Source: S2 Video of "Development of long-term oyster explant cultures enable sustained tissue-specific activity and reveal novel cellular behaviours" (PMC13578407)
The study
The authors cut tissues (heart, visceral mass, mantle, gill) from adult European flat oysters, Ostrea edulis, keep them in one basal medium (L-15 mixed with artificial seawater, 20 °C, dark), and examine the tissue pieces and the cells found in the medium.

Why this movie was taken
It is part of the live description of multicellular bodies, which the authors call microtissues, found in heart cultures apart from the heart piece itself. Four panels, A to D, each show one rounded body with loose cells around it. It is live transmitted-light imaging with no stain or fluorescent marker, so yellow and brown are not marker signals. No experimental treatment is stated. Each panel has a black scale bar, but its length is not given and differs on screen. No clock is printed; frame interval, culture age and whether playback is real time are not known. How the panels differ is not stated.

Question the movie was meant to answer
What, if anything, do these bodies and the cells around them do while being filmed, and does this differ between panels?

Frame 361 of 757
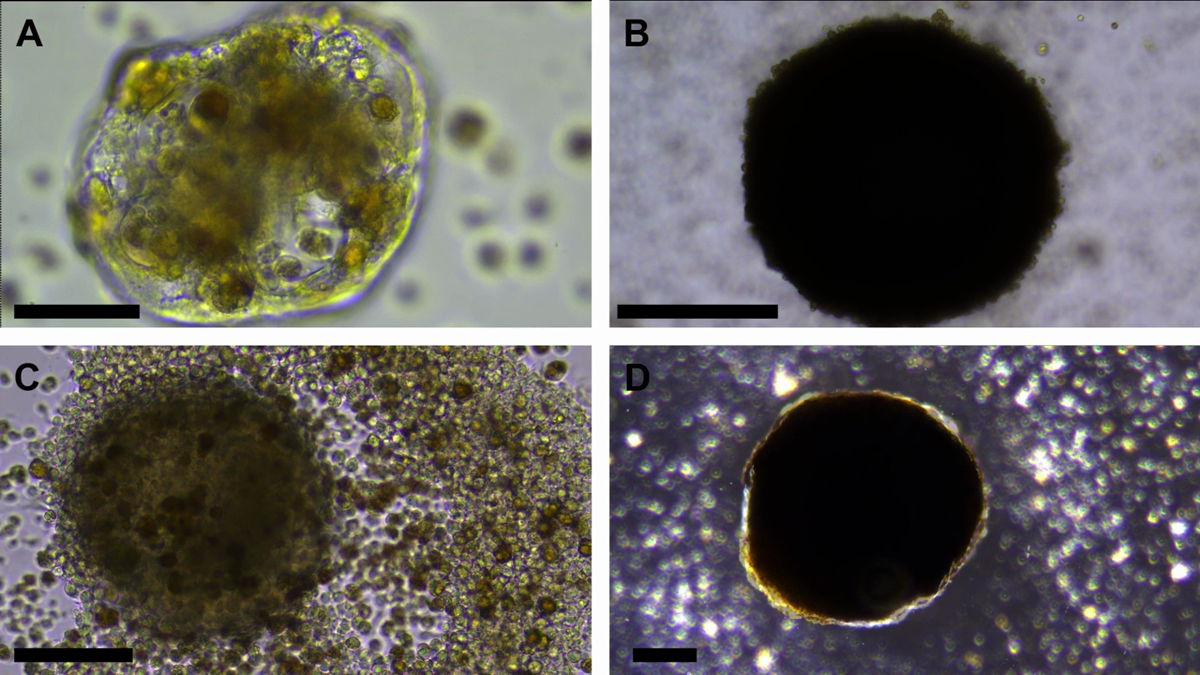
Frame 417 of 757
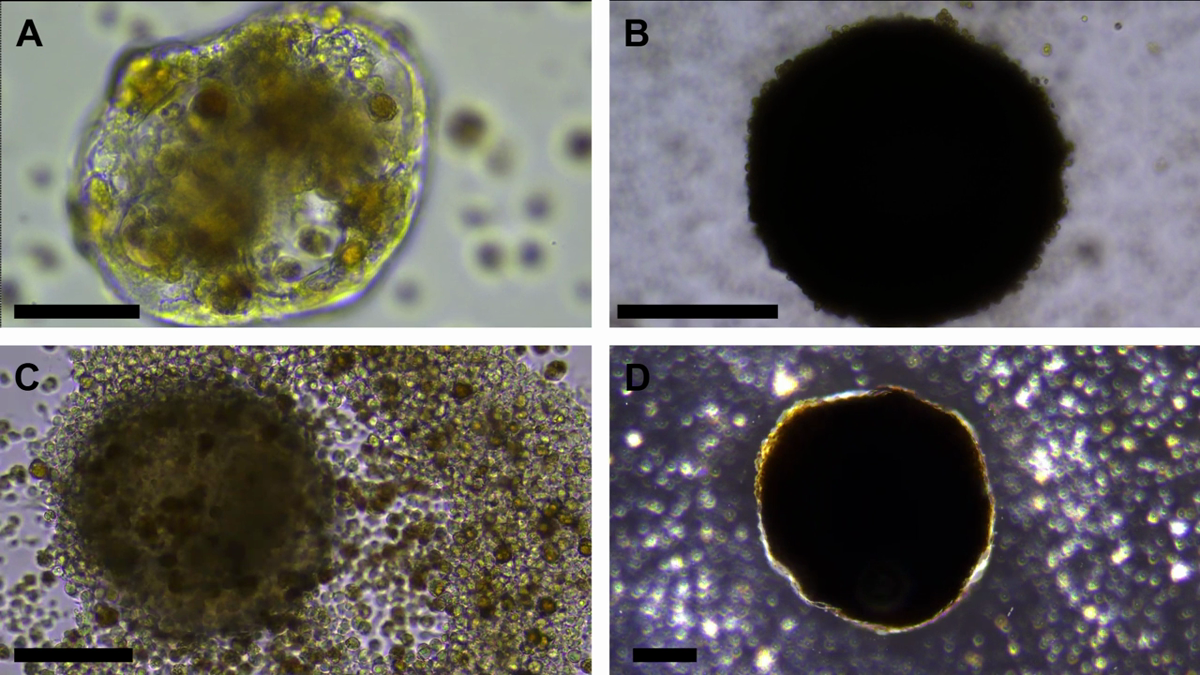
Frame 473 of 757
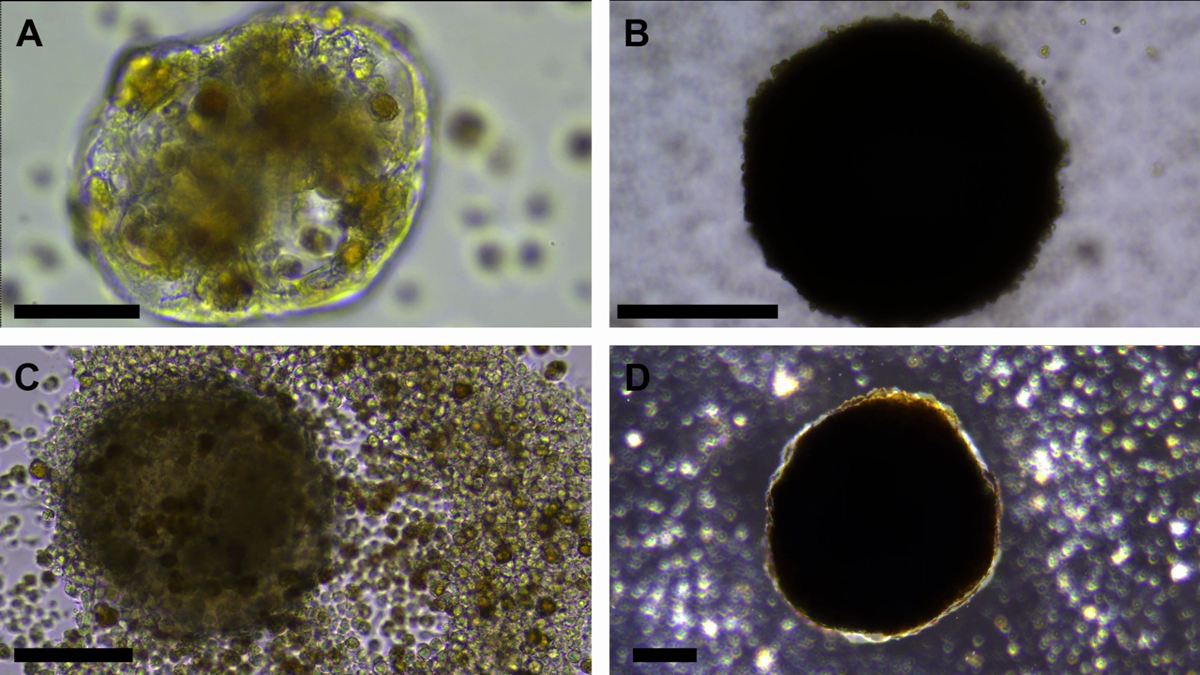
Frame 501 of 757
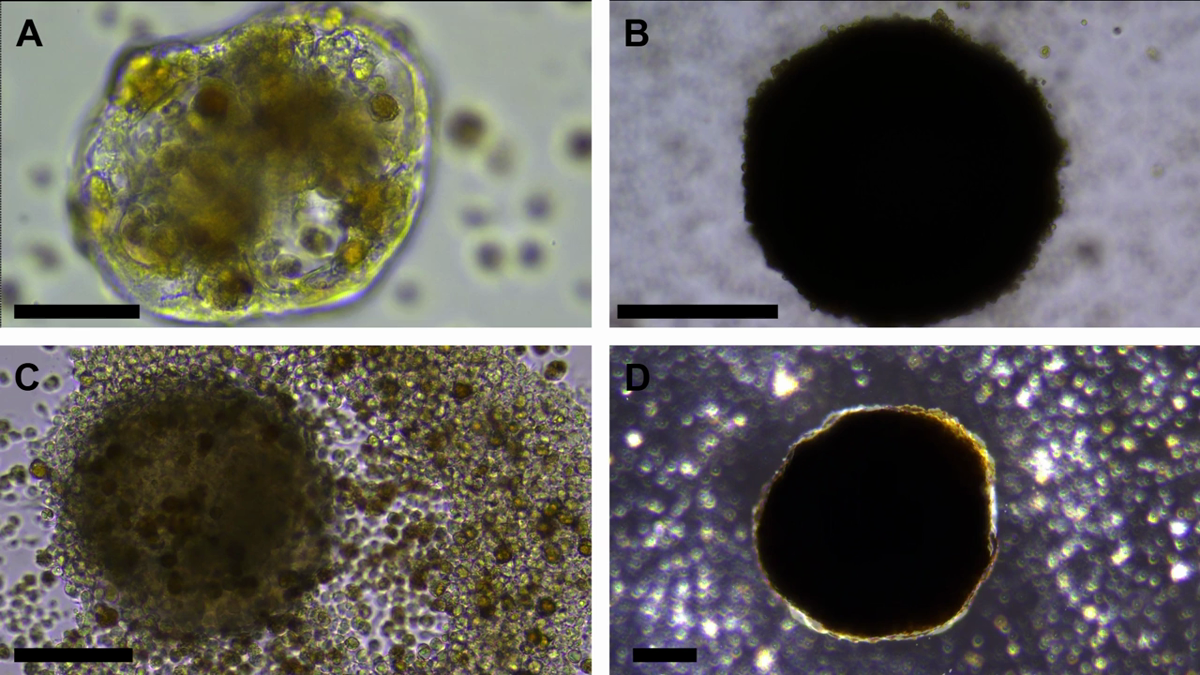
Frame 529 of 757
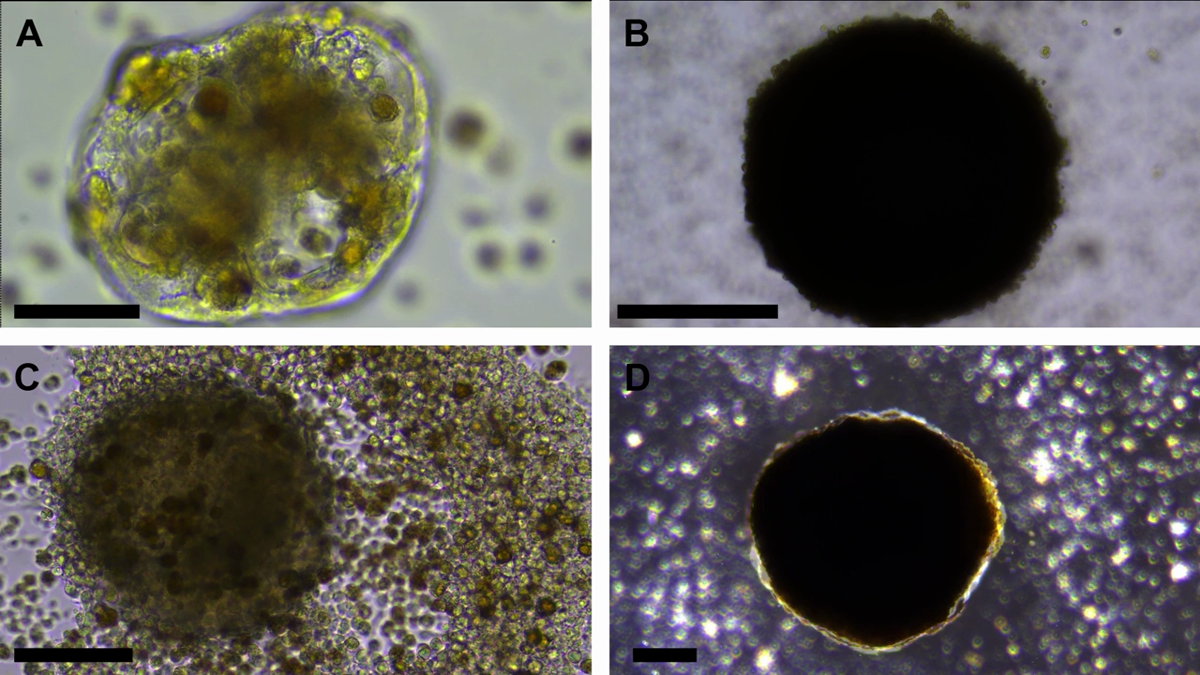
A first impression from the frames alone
Water around the spinner turns as if dragged by a solid ball, hinting that the body pushes against the dish. Two tracers can be followed by eye: a short double streak (frames 324-417) and a pair of small pigmented particles (frames 529-604). Each moves about 30 degrees clockwise at roughly 1.4 body radii from the centre, while the body turns about 80 to 105 degrees, so the water turns at about 0.3 of the body's angular rate. Established physics: at low Reynolds number, fluid round a rigid rotating sphere falls off as the cube of radius over distance, about 0.35 here. Cilia sweeping on the visible rim should instead disturb or reverse this co-rotation. A free self-propelled body exerts no net torque on the water, so a clear co-rotating flow suggests the balancing torque is taken by the dish, for example by cilia walking on it, or by counter-flow hidden beneath. My measurements are rough and the wall is ignored. This extends the notes, which reported only the sense of the flow.

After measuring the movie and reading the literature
Spinning oyster microtissue drags the surrounding water along
One round body from an oyster heart culture spins and carries nearby water round with it roughly as a solid ball would, which argues against simple all-over or belt-like ciliary pumping but does not show that it pushes against the dish.

What cannot be settled comes first. The movie shows one focal plane of unknown height, no view beneath the body and no stained cilia, so what turns the body, and whether it pushes on the dish, is untested. The finding rests on one body: of four panels only D rotates, and A, B and C give zero by the same measurement. None of the four other movies has a spinning body.

What is seen is clear. The body turns about 15 degrees clockwise per picture, 781 degrees in all, while its centre circles in step with the spin. The reader's two tracers move at 0.28 and 0.41 of its rate at about 1.45 radii. Automatic tracking gives 134 track pieces in the water. All 59 near the rim co-rotate, and 70 of 75 farther out; the other five are essentially still. Shuffled frames give almost no tracks. Median angular rate falls from 0.55 of the body's just outside the rim to 0.29 at 1.4 and 0.05 at 2 rim radii, with exponent 3.8 (3.4-4.3).

A sphere spinning close to a no-slip floor would give a similar but slightly stronger and flatter curve. Tracers off the equator may explain the shortfall; sharper tracers are faster near the rim, but only suggestively. Some measurements do not fit neatly. Water beyond 1.6 radii did not slow when the body did, and near-rim water is slower along part of the outline, which could mean local cilia or simply an uneven edge.

The first reader's interpretation is half supported. Torque-free models with cilia all over or in an equatorial belt predict still or reversed water in this plane, which is not seen. A fully ciliated lower half is disfavoured only if the focal plane is near the equator. But a torque-free body with a small cap of swirling cilia below gives nearly the same profile as one pushing on the dish, and fits at least as well. Circling does not decide it, since a swimmer with thrust and spin fixed in its body would also circle (established physics).

The passages I read describe a ciliated subset of microtissues but no spin or flow; no figure could be opened. The flow physics is known from micro-rotors near walls and swirling squirmers, and rotating ciliated spheroids from airway tissue. What remains new is the profile round one oyster microtissue. Beads at several depths, especially beneath it, would test for hidden counter-flow.

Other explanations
1) Net torque carried by the dish (contact or cilia walking), about 28%. For: rigid-drag-like profile. Against: measured flow is weaker and steeper than calculated. The circling centre is expected either way. 2) Torque-free small cap of cilia underneath or on top, counter-flow out of view, about 32%. For: calculated profile fits at least as well. Untested: no tracer seen under the body. 3) Torque-free uniform cilia, equatorial belt, or fully ciliated lower half, about 10%. Models (axisymmetric sphere, vertical axis, focal plane at the equator) predict zero, -0.32, or near 0 to 0.16 at 1.1 radii, against 0.55 measured. A different focal height weakens this: half a radius above the equator, the lower-half model gives 0.44 at 1.1 and 0.16 at 1.4 radii, though steeper in the mid range than the data. The sharp rim makes the equator likely but does not prove it. 4) Local or asymmetric cilia on part of the rim, about 23%. For: water is slower by 0.1-0.2 in sectors 135-360 deg. Against: almost no backward steps; uneven outline and tracer depth give the same effect. 5) Passive rotation in an ambient vortex, about 5%. Against: swirl strongest at the rim, still background cells. 6) Frame-rate or tracking artefact, about 2%. Against: shuffle test, smooth decay, A-C give zero rotation.

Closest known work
Nearest: PMC10336088 (opened), micro-rotors spinning beside a no-slip wall, with the single-rotor flow and wall image. Same: flow round a spinning sphere by a wall. Differs: external optical torque, not tissue. PMC5070036 (opened): torque-free swirling squirmer for Volvox; same torque-free principle, no wall. PMC11888266 (opened): AggreBots; cilia arrangement governs turning, including rotation in place. PMC10811512 (opened): Anthrobots, circling ciliated airway spheroids. Neither gives a water profile in the passages read. PMC7271890 (opened): Pacific oyster heart explants, aggregates and gill cilia; no rotating body in the passages read. Left as new: a measured swirl profile round one spinning oyster heart microtissue, and the calculation that this plane cannot tell dish torque from a hidden cap.

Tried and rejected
Fitting about the fixed pivot gave exponent 4.5; I use the moving body centre (3.8). The exponent as a test of net torque was rejected because wall and tracer depth both alter it. Panel B as a tracking null failed (488 noise tracks, 271 clockwise); direct rotation measurement replaced it and gave zero in A-C. Sharpness as a depth measure was only suggestive. Solver error at 1.1 radii is about 5% between grids; the lower-half model is grid-sensitive (near 0 to 0.16). Uniform slip gives near-zero flow, as it should. The S1 flow was not quantified.

